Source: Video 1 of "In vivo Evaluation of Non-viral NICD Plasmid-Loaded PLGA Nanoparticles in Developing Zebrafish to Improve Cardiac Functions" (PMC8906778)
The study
The authors make biodegradable PLGA nanoparticles that carry a plasmid encoding the Notch intracellular domain, with antibodies against Tie1 and Tie2 intended to target endothelium. They test the particles' toxicity, distribution and effects on gene expression and heart function in zebrafish embryos and larvae.

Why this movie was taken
It belongs to the bio-distribution experiment. Wild-type AB larvae were injected at 48 h post-fertilisation, through the common cardinal vein, with nanoparticles in saline loaded with the fluorescent dye coumarin-6. The methods say these particles carried the Tie antibodies; the movie caption does not. Still images were taken 2 h after injection; the movie's exact time is not stated. Single-channel fluorescence shown in grey, 10x objective, one panel; bright signal is meant to report coumarin-6. The matching figure shows the tail, so this is probably the tail; the frames carry no labels, clock or scale bar. About 41 of the 246 frames are distinct; the frame interval is not stated.

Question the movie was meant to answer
Where are the injected particles in the vascular system, and how do they behave over time?

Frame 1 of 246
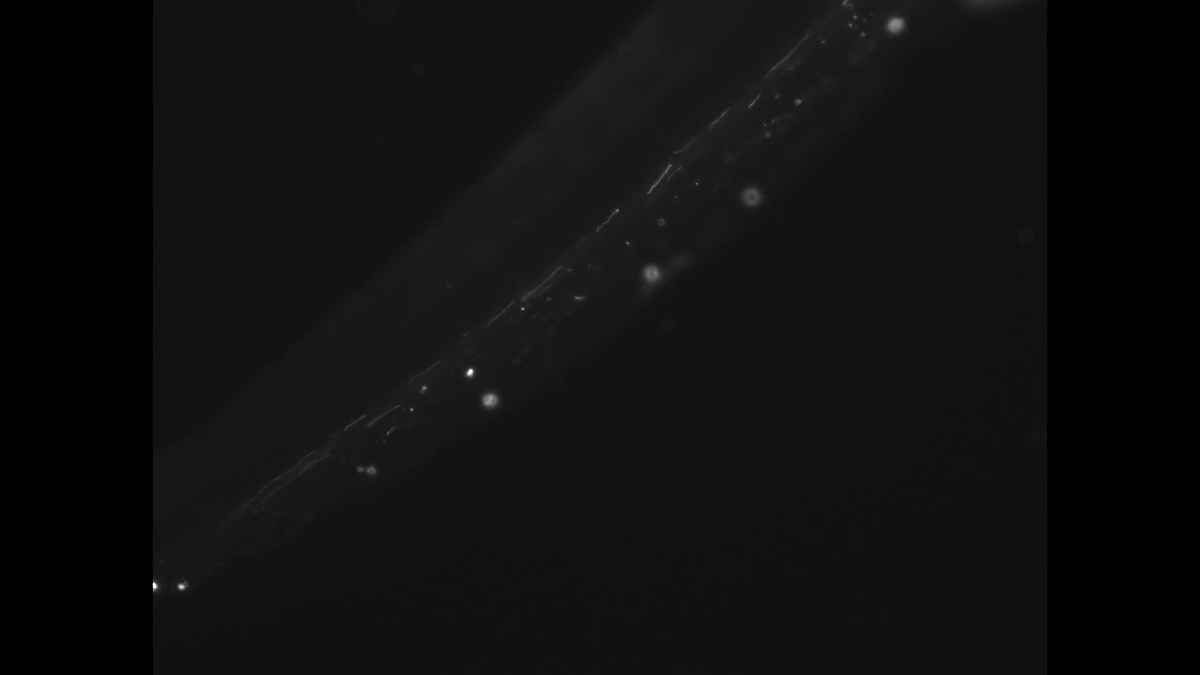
The larva's tail circulation is carrying injected particles while part of the load already appears to sit still. At around two days, blood driven by the heart normally runs tailward in the caudal artery beneath the notochord, then returns through the caudal vein and its plexus, a slower network of channels just ventral to it. Coumarin-6 marks the particles, though not the plasmid or its expression, so the movie can test which particles stay in the stream and which are held by the vessel bed.

Thin streaks line up in a narrow track along the tail axis, probably the caudal artery, between the dim dorsal muscle and the ventral tissue. They are most likely particles carried some distance during one exposure; their broken, uneven lengths fit this better than a continuously coated wall, but one frame cannot prove flow or its direction. Ventral to the track, compact dots lie scattered where the venous plexus should be, as expected of slow or arrested particles. In other zebrafish work, scavenger endothelial cells and macrophages there capture nanoparticles; Tie-antibody binding or simple lodging could look the same. The larger, blurred round spots are probably clumps or loaded cells out of focus, some perhaps outside vessels.

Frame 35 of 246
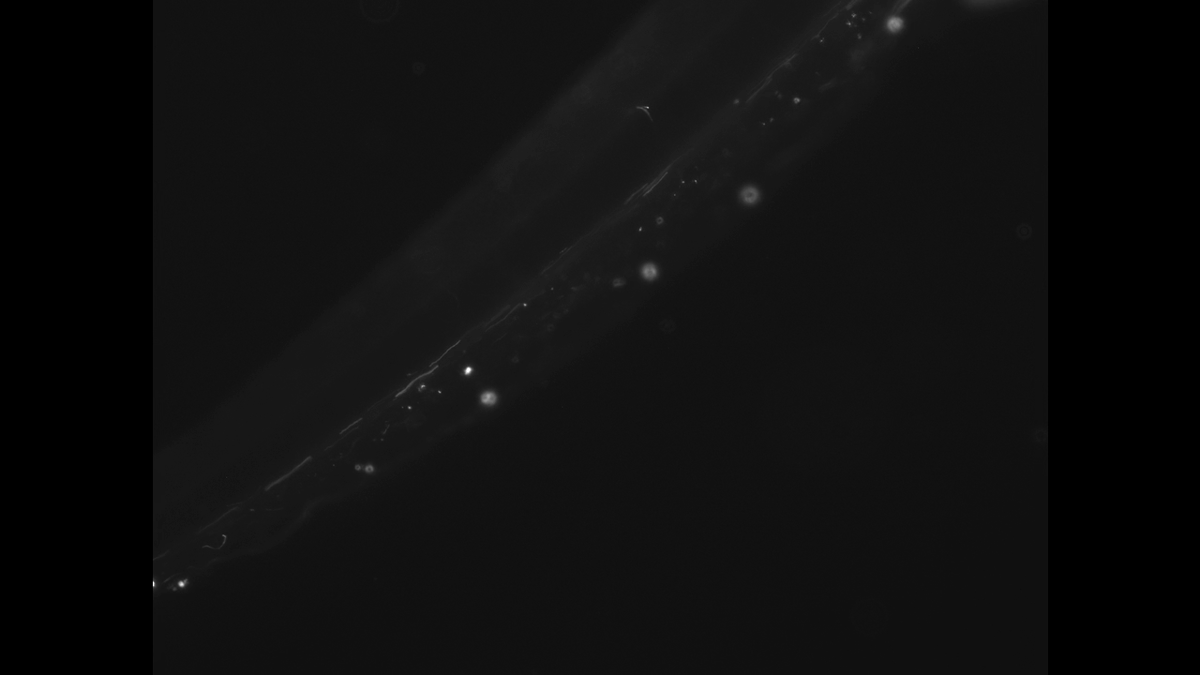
The heart is driving particles around a working tail circuit, and this interval shows flow that the first frame could not. Arterial streaks step tailward, each starting where the last one ended, so they trace moving particles and confirm the axial track as the caudal artery. Near the tail end, streaks hairpin ventrally and run back headward, one into the plexus and one into the ventral vein, so the artery probably feeds the venous bed there directly. One particle, or a few in succession, turns from the artery into a thin dorsal branch and climbs until only a forked trace remains midway through the muscle, so this intersegmental vessel is probably open and perfused. An earlier, fainter particle took the same path, reached the dorsal margin and began drifting tailward, probably in the dorsal longitudinal anastomotic vessel.

Ventrally, a broad, out-of-focus streak runs headward along the lower edge and out of view: venous return, probably carrying a clump or labelled cell. In the plexus, one small body creeps headward and slows, perhaps through wall contact or a narrow channel. Many compact dots and the large round spots hold position throughout, so they are arrested or paused. Tie binding, scavenger uptake and simple lodging remain indistinguishable.

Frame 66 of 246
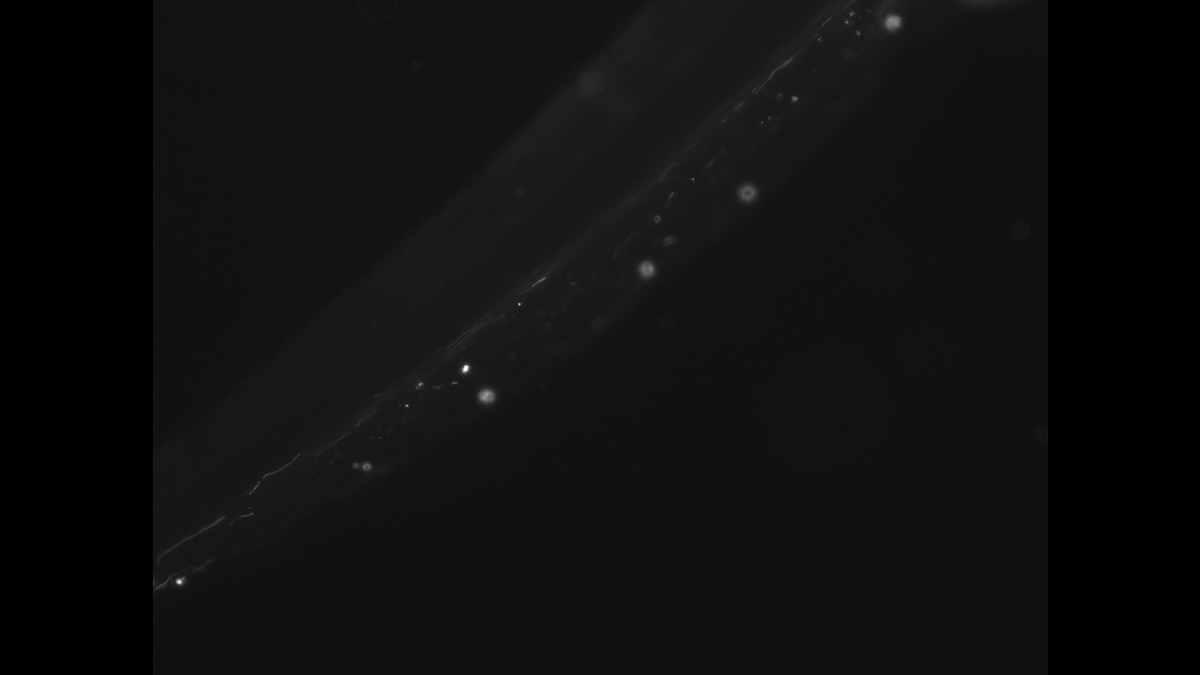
The plexus is a slow, stop-start return bed: some particles that looked arrested were only paused. Two compact dots hold almost still for part of this interval, then stretch into short streaks and move headward, one of them slipping past a stationary ring-shaped spot. The particle that hairpinned from the artery into the plexus also stops near the tail end and later moves on. The body I described as slowing keeps going too, passing alongside a fixed round spot without being held. Weak, reversible wall contact, narrow channels or pulsing flow could all produce this; stable internalisation is unlikely for these movers. The brightest spot and the large round bodies stay put and remain candidates for firm binding, uptake or lodging.

Arterial streaks continue tailward, while a blurred clump or labelled cell drifts headward in the ventral return. The particle in the intersegmental vessel climbs slowly to the dorsal margin, blurs out of focus and starts to move headward there, while the fainter one before it keeps drifting tailward. The dorsal longitudinal vessel therefore probably carries blood both ways from this one feeder, far more slowly than the artery does.

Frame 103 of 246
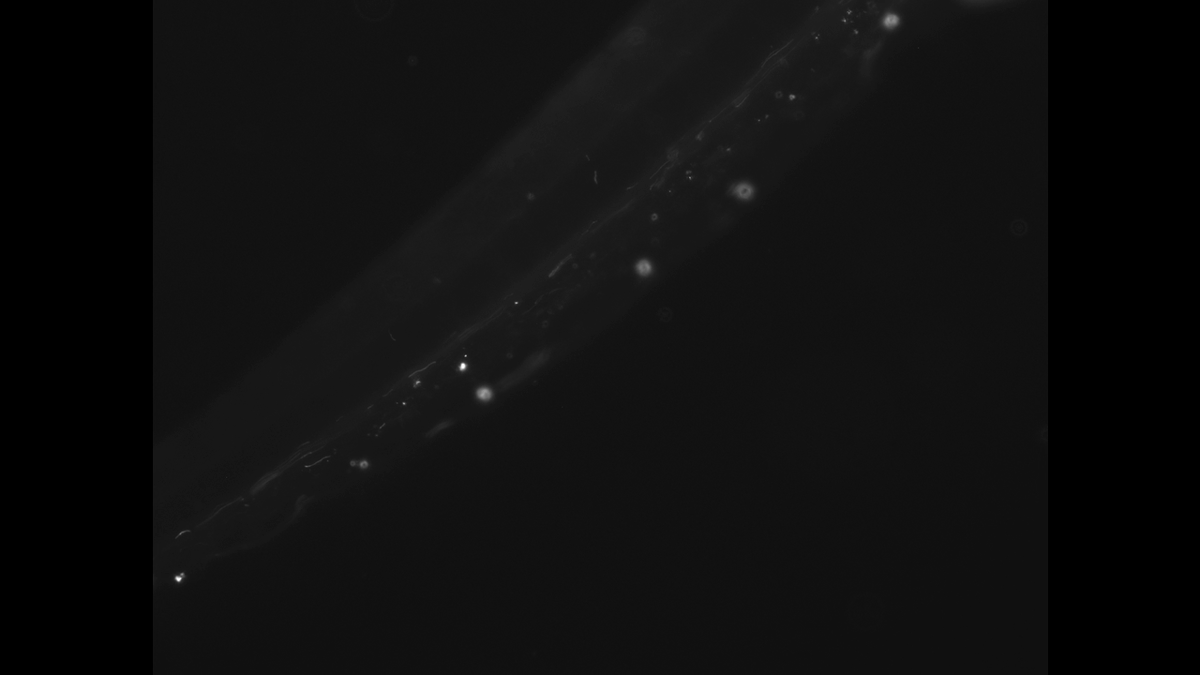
The intersegmental circuit now shows both limbs and the dorsal link between them. The fainter of the two particles that climbed the same vessel reaches the next segment tailward, turns ventrally, sharpens and descends through the muscle as a short streak. Its follower stays blurred at the dorsal margin and moves headward toward the next segment on the other side. One arterial intersegmental vessel thus appears to feed neighbours on both sides through the dorsal longitudinal vessel. Further tailward, one particle climbs and slows while another descends in the adjacent segment; in yet another segment a particle barely creeps ventrally.

At the tail end, a streak hooks off the artery and continues in the next exposure through a curved channel into the ventral vein, a direct artery-to-vein turn. That vein returns blurred clumps or labelled cells headward one after another, past the fixed round bodies. Just below the artery, an in-focus particle nearly stalls, then resumes headward through the plexus. Two small particles approach the brightest fixed spot; afterwards a tiny dot appears beside it and stays. That could be a fresh arrest, on a sticky clump, a scavenger cell or in a narrowed channel, but earlier pauses ended in release. The other large fixed bodies remain held despite continuing flow.

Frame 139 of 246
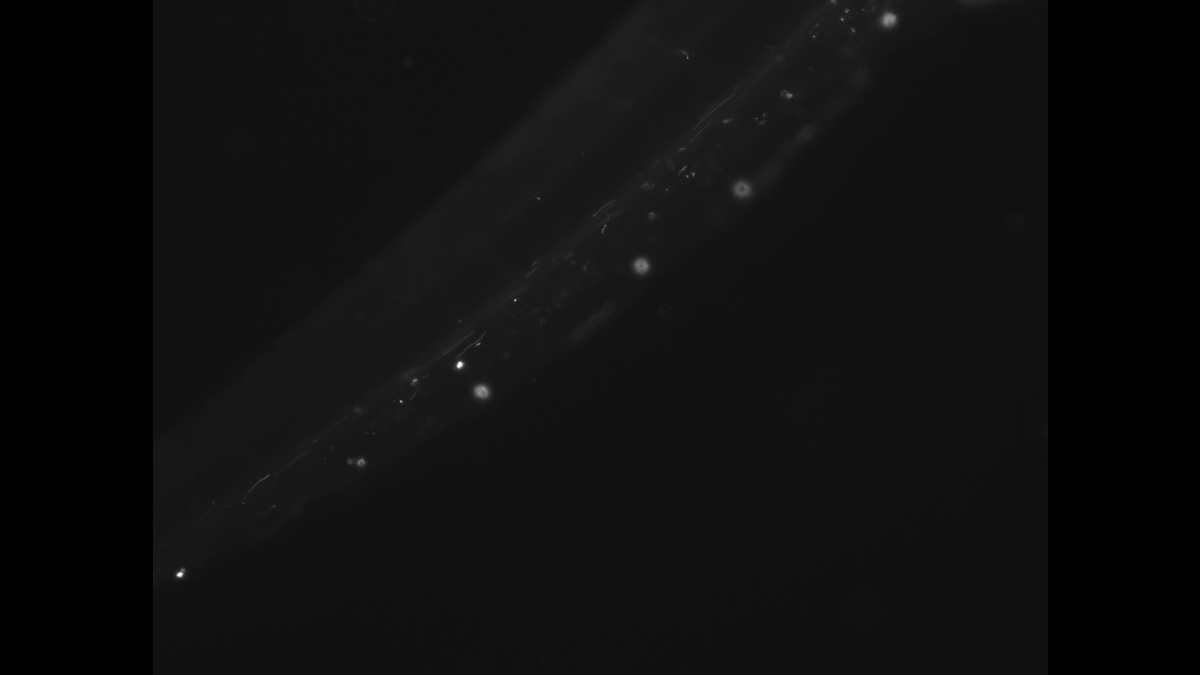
The intersegmental loop closes: particles followed up one artery and along the dorsal margin now come down two different veins into the ventral return. The one that turned tailward descends to the axis, slows as it crosses the caudal artery's level, and ends on the ventral side moving separately from the arterial streaks. Its follower, which went headward, turns down at the next segment, sharpens, drops faster to the axis and bends headward on the venous side. A third particle comes down behind it by the same route and is high in the muscle as the interval ends.

The tiny dot I called a possible fresh arrest creeps headward away from the brightest spot, until a gap wider than itself separates them, and a faster particle overtakes it; it was slowed rather than captured. By contrast, a sharp dot at the artery's ventral edge holds while streaks sweep past, as does the brightest spot. Their retention withstands flow, but its cause remains open.

Two blurred bodies in the ventral vein each slow and shorten at about the same stretch before moving on, suggesting local vessel geometry, perhaps a widening or bend, rather than adhesion.

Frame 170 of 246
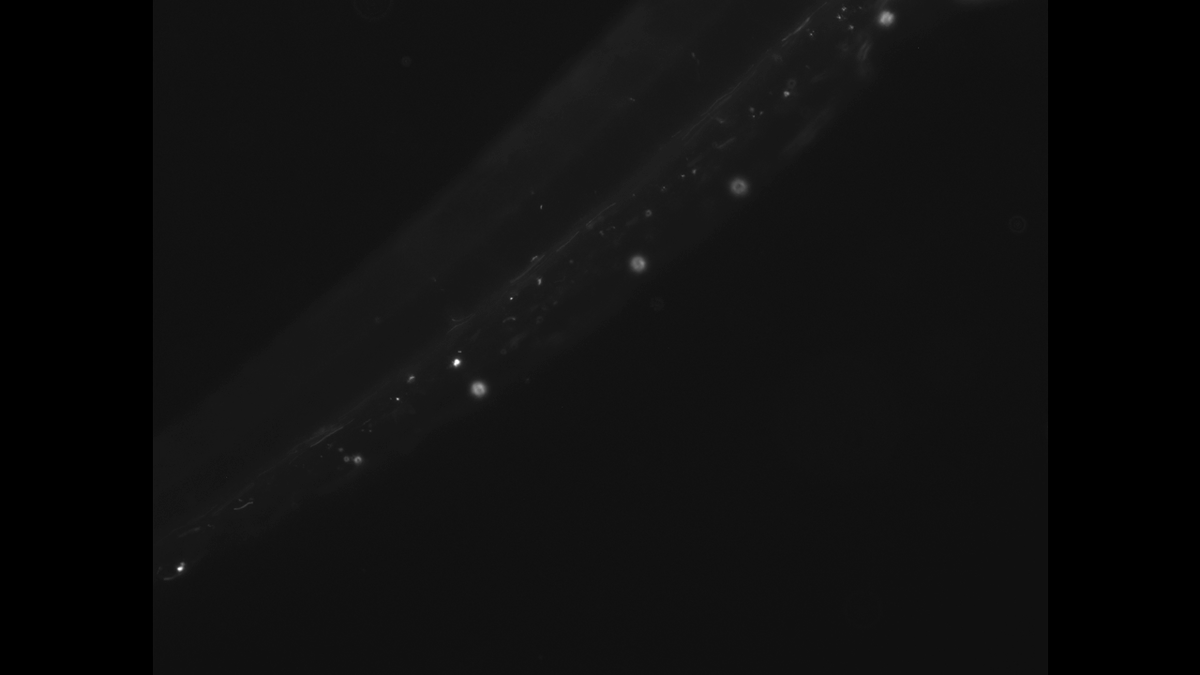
Neighbouring intersegmental vessels are carrying blood in opposite directions at once. Near the head end of the field, the particle that was high in the muscle descends, speeds up near the axis and bends headward as it enters the venous side, while another climbs in the adjacent segment and slows. Further tailward the same pairing appears, with one particle climbing and one sinking in the next segment. Between these pairs, a particle that has been sinking through the muscle for some time barely creeps ventrally, at about one twentieth of the arterial speed, so flow in that vessel is probably weak.

In the plexus, a particle pauses beside two held dots and then leaves headward while both remain. Another slips past the sharp dot at the artery's ventral edge, slowing to a short mark beyond it. Particles in nearly the same place thus have different fates, which suggests local capture by a wall site or scavenger cell, or lodging, rather than regional stasis.

One blurred body in the ventral vein passes two large round bodies at a fairly steady pace. Those bodies therefore do not block the vein, and may lie at another depth or outside it.

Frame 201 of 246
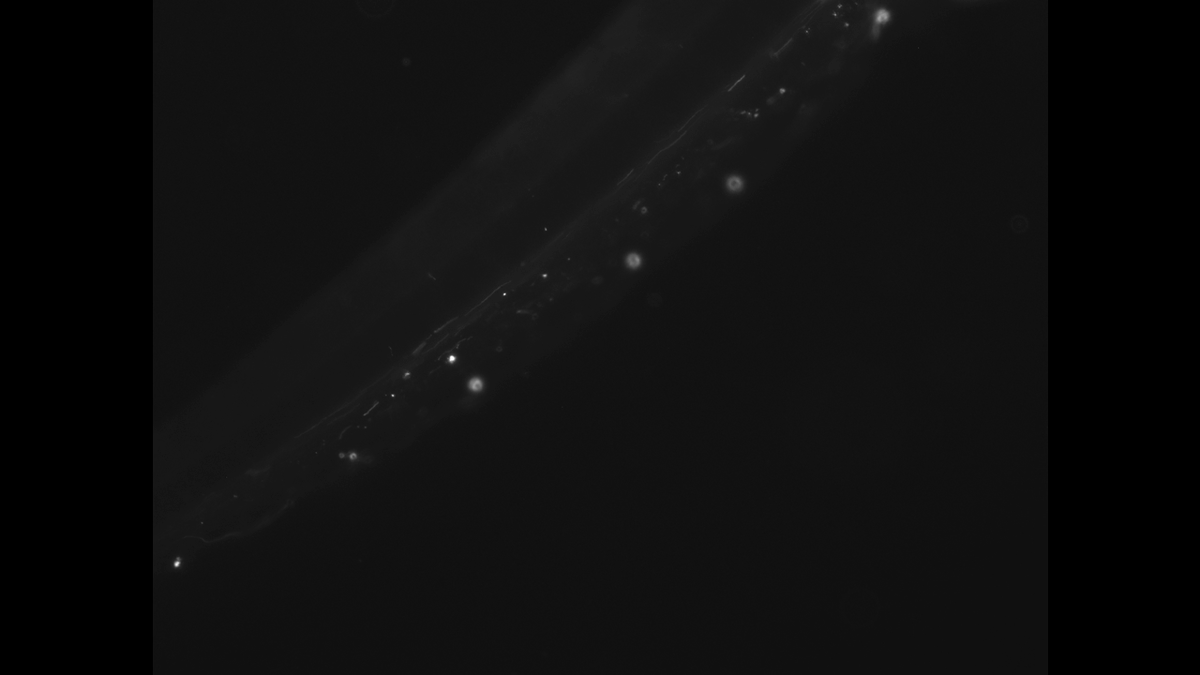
The plexus holds particles for different lengths of time, and neighbours separate. In one close pair, the headward dot stays beside its partner, stretches into a short streak and is gone, while the partner remains. Another particle arrives as a short streak ventral to the artery-edge dot, holds nearly still for most of the interval, then stretches away. A later dot that had stopped beside the brightest spot also stretches off headward, the second visitor released from there. Weak wall binding, local geometry or variable flow could explain these releases. A further dot creeps slowly headward even allowing for a slight shift of the whole tail, as rolling contact or a carrying cell would.

The sharp artery-edge dot, the brightest spot and most large round bodies still hold under flow, their cause unresolved. The round body next to the brightest spot has slid headward by about a third of its diameter, so it may roll, be carried, or lie at a different depth from its neighbours. The slow intersegmental particle creeps steadily toward the axis, somewhat faster than before, while another climbs in a segment further tailward, so that vein is perfused, though slowly.

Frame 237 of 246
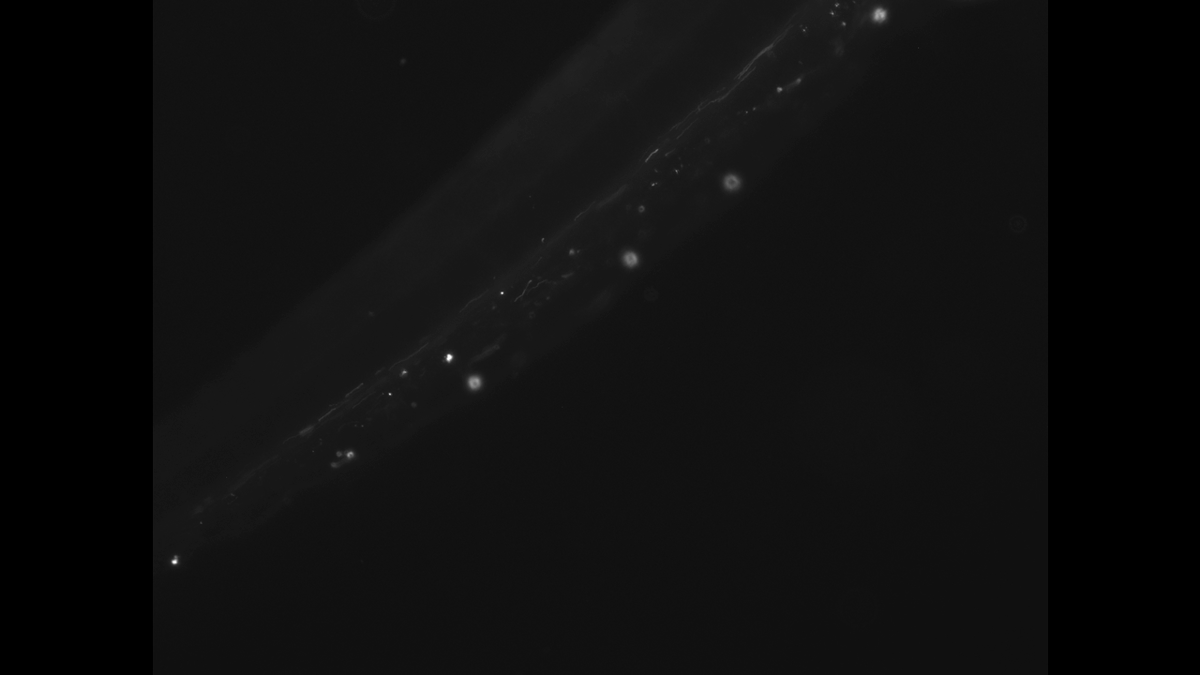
The plexus keeps exchanging its held particles: some let go as others arrive. The dot that had been creeping stretches into a streak, moves off headward and almost stops again a little further on. In a small cluster nearer the head, brighter arrivals creep through and leave while two small members stay. The partner left from the close pair has not moved. Meanwhile a blurred clump or labelled cell runs along the ventral channel near the tail end, slows step by step, and almost stops beside a fixed ring-shaped pair. Another particle passes the ring-shaped spot further headward and settles beside a fixed dot just beyond it. Gradual slowing suits entry into a wider or slower channel, or growing wall contact; both arrivals may be pauses, as earlier ones were.

The slow intersegmental particle creeps on almost to the artery's level. Further tailward, one particle climbs and blurs toward the dorsal margin while another sharpens as it sinks in the next segment; arterial streaks continue tailward, so the heart still drives this circuit. The artery-edge dot, brightest spot and most large round bodies outlast every release. They remain the best candidates for capture, but the dye alone cannot separate Tie binding, scavenger uptake or lodging.

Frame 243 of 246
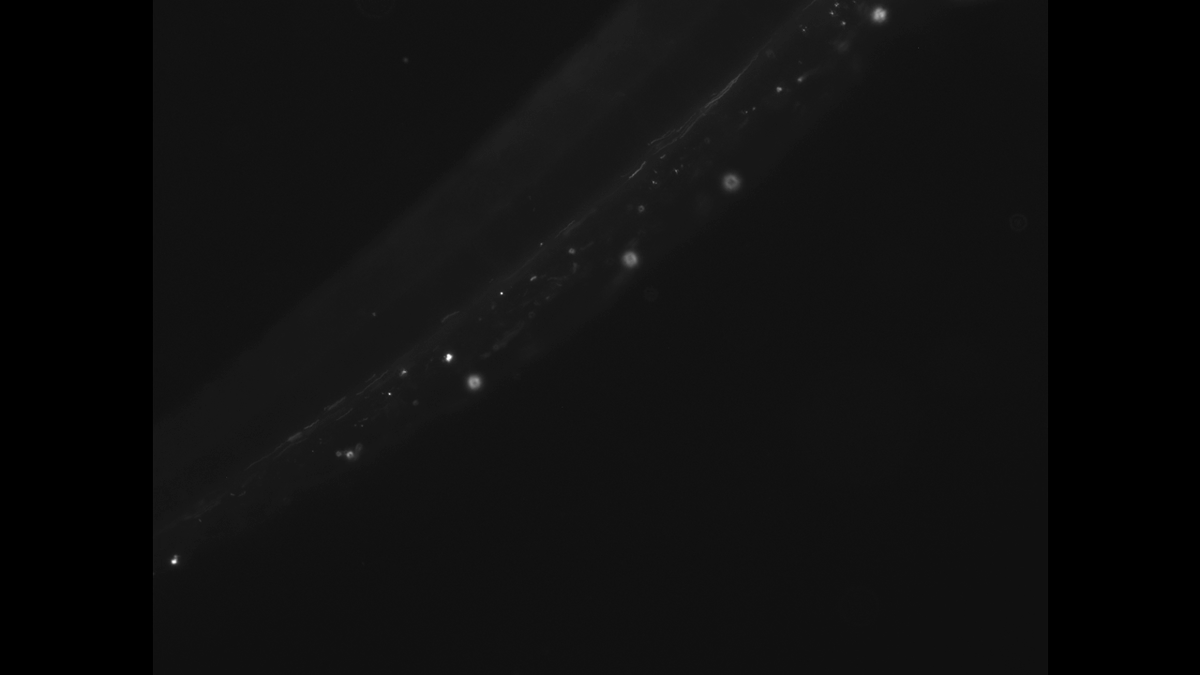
The plexus lets go of one recent arrival and still holds the other. The blurred clump or labelled cell that nearly stopped at the ring-shaped pair now lies on its headward side, while the pair stays put, so that stop was a pause. The particle that settled beyond the other ring-shaped spot is still there, pressed a little closer to the fixed dot beside it; whether it is captured or delayed cannot yet be said. Between these, a particle that drew a long winding streak shortens abruptly near that streak's headward end, probably on entering a slower channel or touching the wall, and a small dot not far headward of it stretches into a streak and leaves.

Arterial streaks still advance tailward, and the slow intersegmental particle creeps slightly closer to the axis, so both circuits remain perfused.

The artery-edge dot, the brightest spot and at least a dozen other compact spots have held throughout. The system thus shows a circulating pool, a reversibly slowed pool in the venous bed and a retained pool. Without vessel or macrophage labels, or particles lacking antibody, this movie cannot attribute retention to Tie binding.

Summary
The heart distributes the particles through a tail circuit that sorts them into moving, delayed and retained pools. In frame 1 the likely caudal artery carries streaks while compact dots lie in the venous plexus. By frame 35 arterial streaks step tailward, ventral bodies return headward, and some streaks hairpin at the tail end into the plexus and vein; another direct artery-to-vein turn follows at frames 66–72. Two particles climb one intersegmental vessel (frames 5–60), part at the dorsal margin, one tailward and one headward, and descend in the segments on either side into the ventral return by frame 139. This traces the intersegmental loop from artery to vein, and by frame 170 adjacent segments carry opposite flow. By frame 66 some plexus dots that had looked arrested leave, and from frames 170 to 243 the plexus keeps releasing some particles and receiving others. The artery-edge dot, the brightest spot and at least a dozen other compact spots hold from frame 1 to 243, apart from a slow drift shared with the tail. The frame interval is unknown, so residence times cannot be converted to seconds. No lasting change in the circulation is evident.

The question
The movie answers this partly. Particles occupy the caudal artery, intersegmental vessels, the dorsal longitudinal vessel, plexus and ventral vein; their motion shows this best in frames 1–35 and 60–139. Many keep circulating, some pause in the plexus and leave (frames 35–66, 170–243), and a sizeable set of compact spots remains throughout. No general coating of vessel walls appears. Vessels are inferred from anatomy and flow, because none is labelled. The movie does not show whether retention means Tie binding, scavenger uptake or lodging, nor whether particles leave the vessels; without an uninjected larva, natural fluorescence in some fixed spots is also possible. In other zebrafish work, Stabilin-2 scavenger endothelium captures nanoparticles in the caudal vein without any Tie antibody [PMC9665412]. Coumarin-6 reports dye rather than plasmid delivery, and it leaks quickly from PLGA particles into albumin or lipid [PMC8399891], so labelled cells need not contain particles.

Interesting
1. The plexus holds neighbouring particles for very different times (frames 35–66, 170–243). This could reflect weak adhesion, channel geometry or local capture. Variable holding is clear; its cause is not. Track dwell times in vessel-reporter larvae, comparing particles with and without antibody, and label scavenger endothelium (stab2) and macrophages (mpeg1).

2. One intersegmental vein carries its particle several times more slowly than neighbouring veins do, from at least frame 41 to 243. It could be narrow, still remodelling or fed weakly through the dorsal vessel. I am confident of the slow flow, but not of its cause. Image lumen width and red-cell speed in gata1 and kdrl reporter larvae, with uninjected controls to test a particle effect.

3. The large round bodies persist as flow passes them, but not all stay fixed to the tissue: the one beside the brightest spot slides headward by about half its diameter, and a clump at the tail end's ventral edge slides further. They may be clumps, loaded cells or deposits on the skin, and a slow roll of the tail would shift superficial material in this way. Their persistence and relative movement are clear, their location is not. Confocal depth sections with vessel and macrophage reporters would locate them.

